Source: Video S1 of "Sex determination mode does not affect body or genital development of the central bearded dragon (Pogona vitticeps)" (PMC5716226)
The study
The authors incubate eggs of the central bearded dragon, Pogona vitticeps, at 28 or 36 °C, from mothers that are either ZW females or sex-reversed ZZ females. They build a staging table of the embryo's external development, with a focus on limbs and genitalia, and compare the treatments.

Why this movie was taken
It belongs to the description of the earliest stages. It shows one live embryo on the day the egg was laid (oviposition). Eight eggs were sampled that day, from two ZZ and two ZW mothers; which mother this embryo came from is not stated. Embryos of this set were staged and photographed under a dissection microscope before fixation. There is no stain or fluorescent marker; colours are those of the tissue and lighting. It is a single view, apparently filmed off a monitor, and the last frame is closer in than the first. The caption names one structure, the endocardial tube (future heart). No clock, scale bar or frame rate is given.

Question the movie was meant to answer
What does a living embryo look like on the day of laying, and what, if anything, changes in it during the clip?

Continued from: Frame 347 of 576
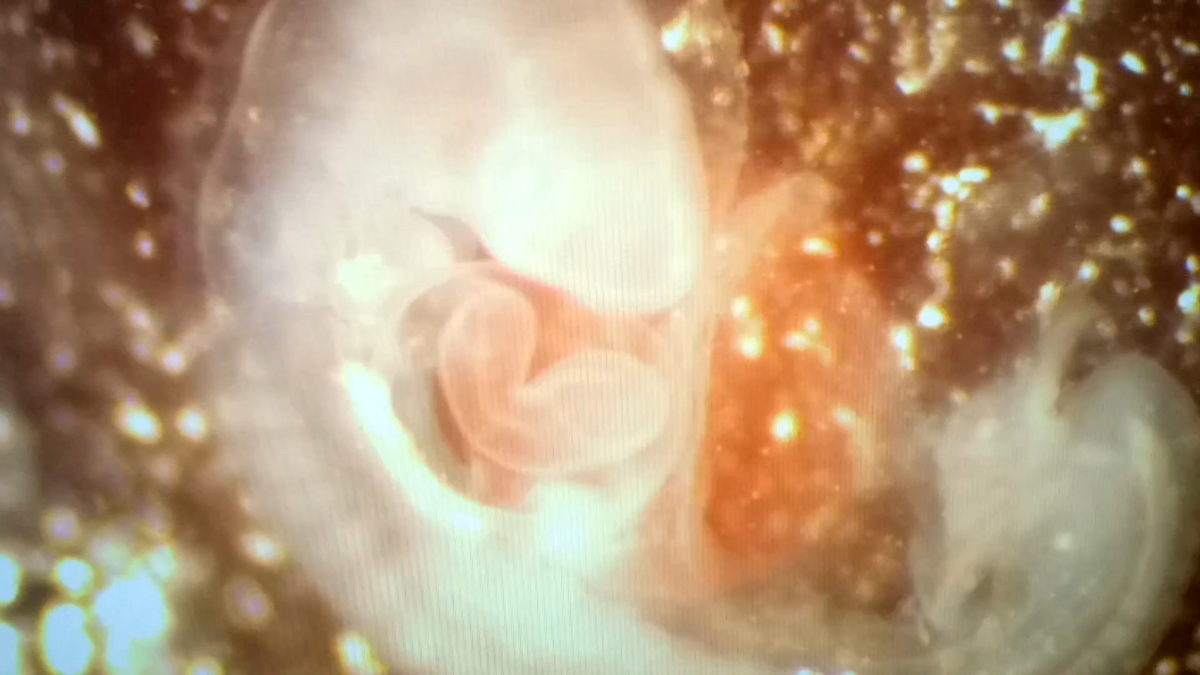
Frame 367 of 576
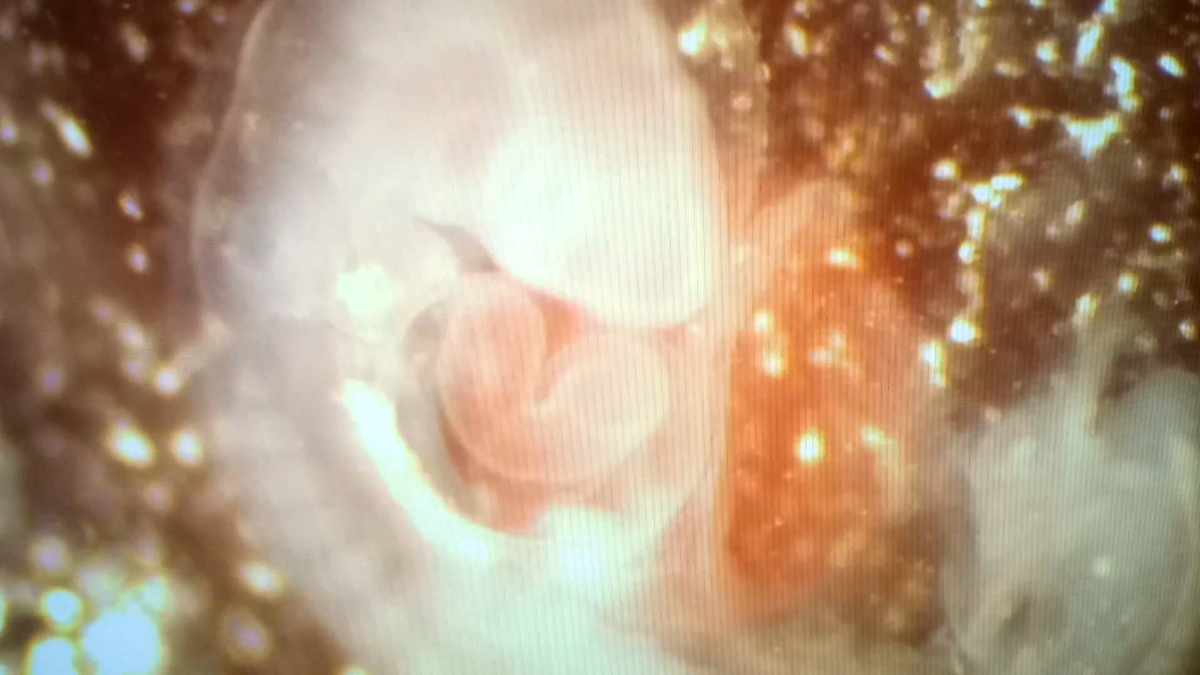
The heart fills quickly and contracts again within the interval. The bend swells to its fullest near frame 360, about 62 frames after the last peak, so one whole beat can now be ordered: fast filling, contraction, slow refilling. While the bend swells, the chest-side segment shortens, its lower wall drawing inward and its upper edge rising. That segment is thus contracting or being pulled in as its neighbour expands, which would fit blood passing from it to the bend, although a hidden inflow could also supply both.

The heart is not resting at the end. The bend's lower wall is already lifting and its outer side has begun to draw in, while the chest-side segment is a round knob pressing the notch to a thin, curved cleft. The inner contour and the outer wall of the bend come closest together when it is fullest, as expected if the lumen fills and the wall layer is squeezed thin. In other vertebrate embryos, cardiac jelly is likewise thickest at the end of contraction [PMC6463132]. Body posture is unchanged.

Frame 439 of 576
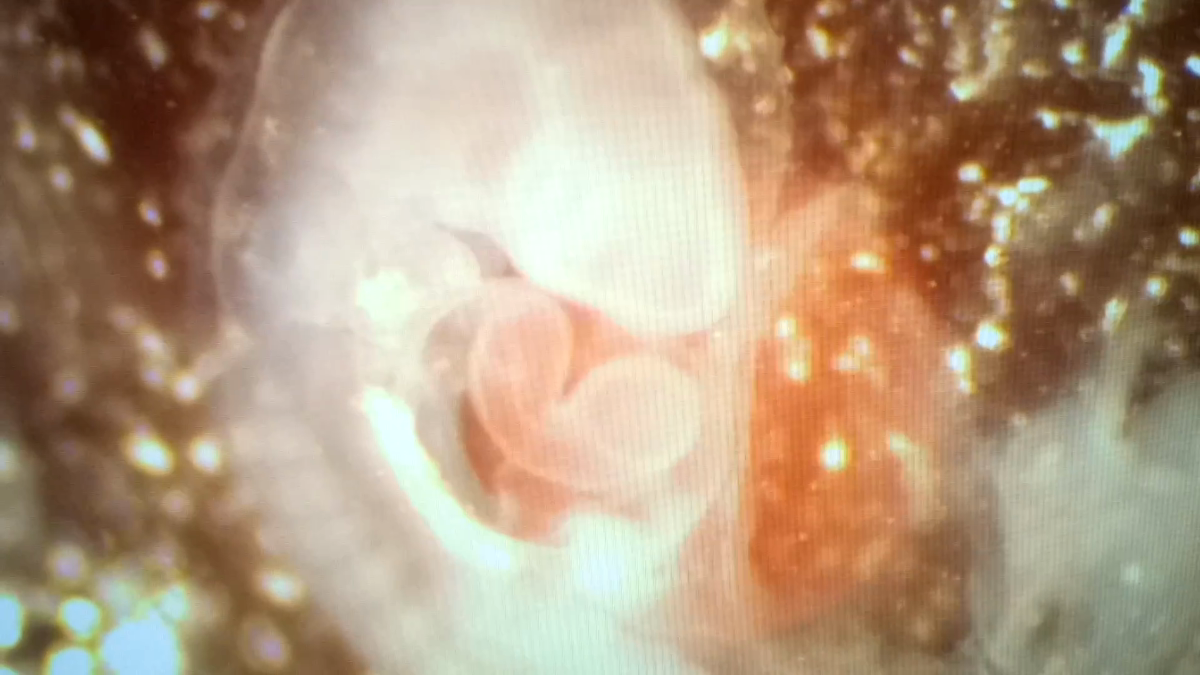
The heart completes another beat and contracts again. The bend finishes narrowing near frame 377, refills slowly with the chest-side segment long and low near 393, then swells fast to its fullest near 422. By the end it is at its slimmest again, with the gap beside it wide, while the chest-side segment is still a plump oval swinging away from the head, as at frame 325.

The bend has now been fullest near frames 45, 107, 170, 235, 298, 360 and 422, always 62 to 65 frames apart. So steady a beat is expected if one group of pacemaker cells drives the coupled myocardium. At 25 to 30 frames per second, an assumption, that would be one beat every 2.1 to 2.5 seconds.

Each beat repeats the same order: the bend narrows while the chest-side segment is tucked in, and that segment re-extends while the bend is squeezed. The limbs therefore act in sequence rather than together. The body holds its posture.

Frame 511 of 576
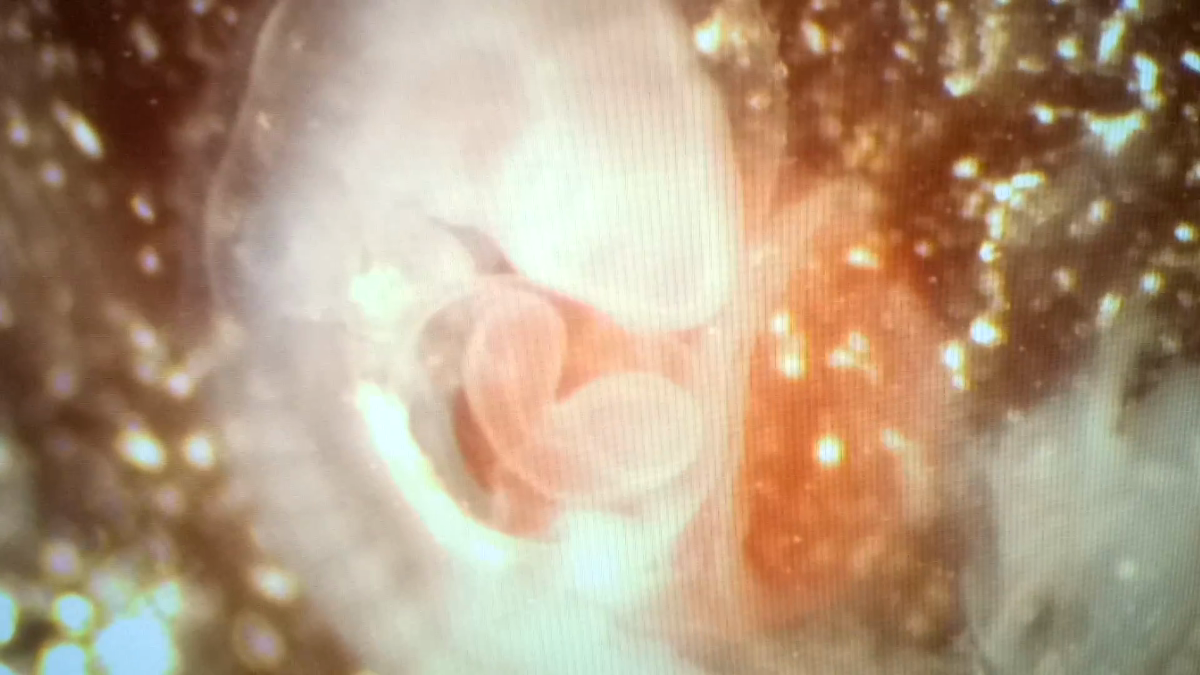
The heart completes another full beat and contracts on schedule, and the order of events along the tube is now clear. The chest-side segment lies longest and lowest near frame 457, then its lower wall draws inward, half done near 474, while the bend swells fast to its fullest near 483. Half-narrowing then reaches the bend's lower wall near 488, its outer side near 494 and the upright limb near 496. The chest-side segment, a round knob with a small core inside a thick pale rim near 491, has re-extended by the end.

Inward movement thus travels from the chest-side segment around the bend and up the upright limb, taking about a third of the beat. In other vertebrate embryos, the ventricular tube contracts as a travelling wave from inflow toward outflow [PMC6463132]. By that rule the chest-side segment probably lies upstream and the upright limb leads toward the outflow. The whole loop also swings with each beat, which may exaggerate the first step, and no blood cells are visible, so chamber names and flow stay unproven. Body posture is unchanged.

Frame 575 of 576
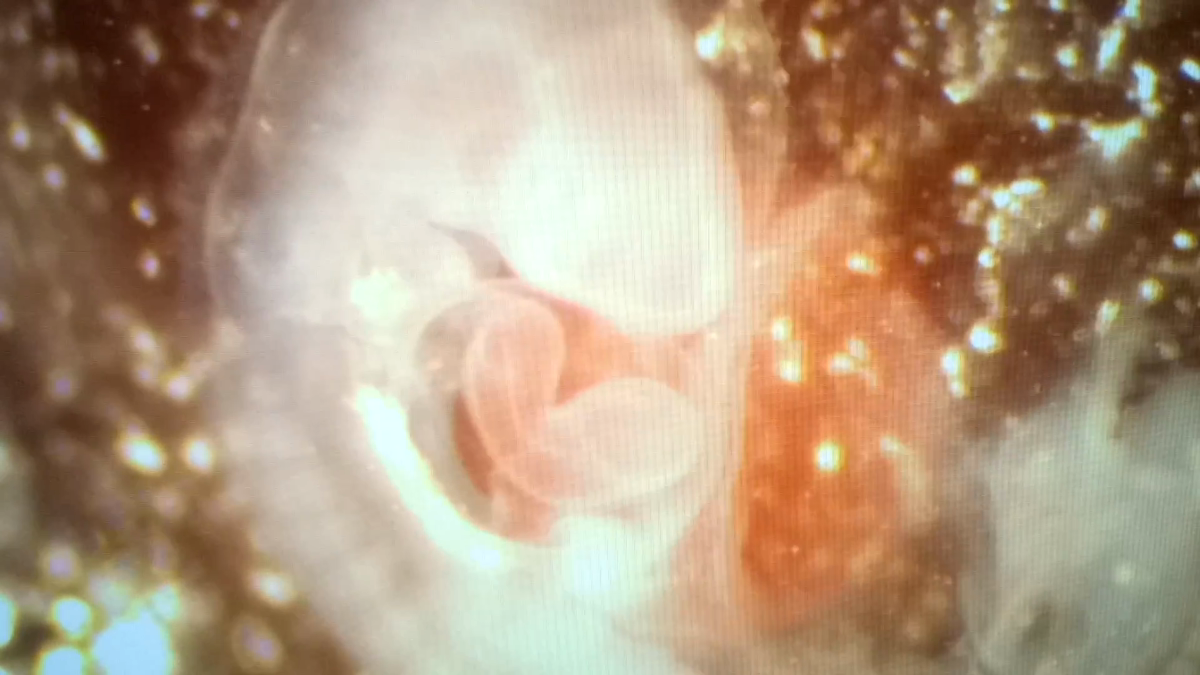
The heart completes a ninth refill and contracts again, so the clip ends mid-beat. From the narrowed pose the bend refills slowly, then swells to its fullest near frame 545 while the chest-side segment shortens and rises. By 554 the bend is already about half narrowed and the chest-side segment is tucked against the upright limb, pressing the notch to a cleft. The bend is slimmest near 562, and by the end the chest-side segment has swung out into a long oval, with the notch open and the gap beside the bend wide. This peak follows the last by about 62 frames, so the rhythm continues with no sign of slowing.

The narrowed upright limb and bend show fine inner contours around a pinker core, probably a nearly collapsed lumen inside its wall, consistent with the captioned endocardial tube; separate layers remain unproven.

Across the clip, the laying-day embryo has a steadily beating, looped heart, but no visible body movement or growth. Contraction appears to travel from the chest-side segment to the upright limb; blood flow and chamber identity remain open, and incubation effects cannot be judged here.

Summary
The embryo was laid with its body plan in place: an expanded head flexed over the chest, a curved trunk with probable somites, a curled tail and a looped heart that already beats. In vertebrate embryos generally, such beats arise in the heart muscle itself, as activation passes between coupled cells and squeezes the endocardial tube.

The heart is narrowed at frame 1 and beats through the whole clip. The bend is fullest near frames 45, 107, 170, 235, 298, 360, 422, 483 and 545, nine beats spaced 61 to 65 frames apart. Within each beat the bend refills slowly, swells fast, narrows within about 18 frames, then starts to refill again without a pause. The chest-side segment shortens as the bend swells, is tucked against the upright limb about 8 frames after the bend is fullest, then swings out and lengthens while the bend is still narrow. Inward wall movement travels from the chest-side segment around the bend to the upright limb. Blood flow and chamber identity are not visible. Head, trunk and tail show no movement of their own.

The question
The movie answers this clearly for general form and for what changes. A living laying-day embryo has a large flexed head, a curled tail and an exposed, looped heart, with no clear limb buds or eye pigment (frames 1 and 217). This fits other work on the species, which finds an initial forelimb ridge and an S-shaped heart at laying [PMC5882870]. The only clear change in the embryo is the heartbeat: compare full at 360 with narrowed at 377. Its larger size late in the clip, by about 45%, comes from the closer view.

It answers only partly for finer detail. The looped structure fits the captioned endocardial tube, but endocardium and myocardium cannot be separated, and no absolute heart rate can be given. One embryo of unstated mother shows neither variation, sex nor temperature effects.

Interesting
1. Contraction appears to travel along the loop: the chest-side segment's lower wall draws in first, then the bend, then the upright limb (frames 474, 488 to 494, 496, and likewise in other beats). Ventricular tubes of other embryos contract as a wave from inflow to outflow [PMC6463132], so the chest-side segment is probably upstream. I am fairly sure of the order of wall movement, less of the cause, because the whole loop also swings. Calcium or voltage imaging, with high-speed tracking of blood cells, would test it.

2. The beat is very even, with intervals differing by only a few frames over nine beats, suggesting a stable pacemaker at this stage. At an assumed 25 to 30 frames per second it would be 24 to 29 beats per minute, below the 50 to 125 reported for reptile embryos at 28 °C near mid-incubation [PMC3236780]; a cool dish, the early stage or a different frame rate could each explain that. Timed recordings at 28 and 36 °C would settle it.

3. An inner contour lies well inside the bend's wall when the heart is narrowed and comes close to the wall when it is full (338, 360). This is what a lumen closing inside a jelly-filled wall would do. Confidence is moderate for the contour and low for its identity; the pinker core is weaker evidence, as the cavity behind is also reddish. Sections stained for hyaluronan, endocardium and myocardium, or optical coherence tomography in live embryos, would test it.

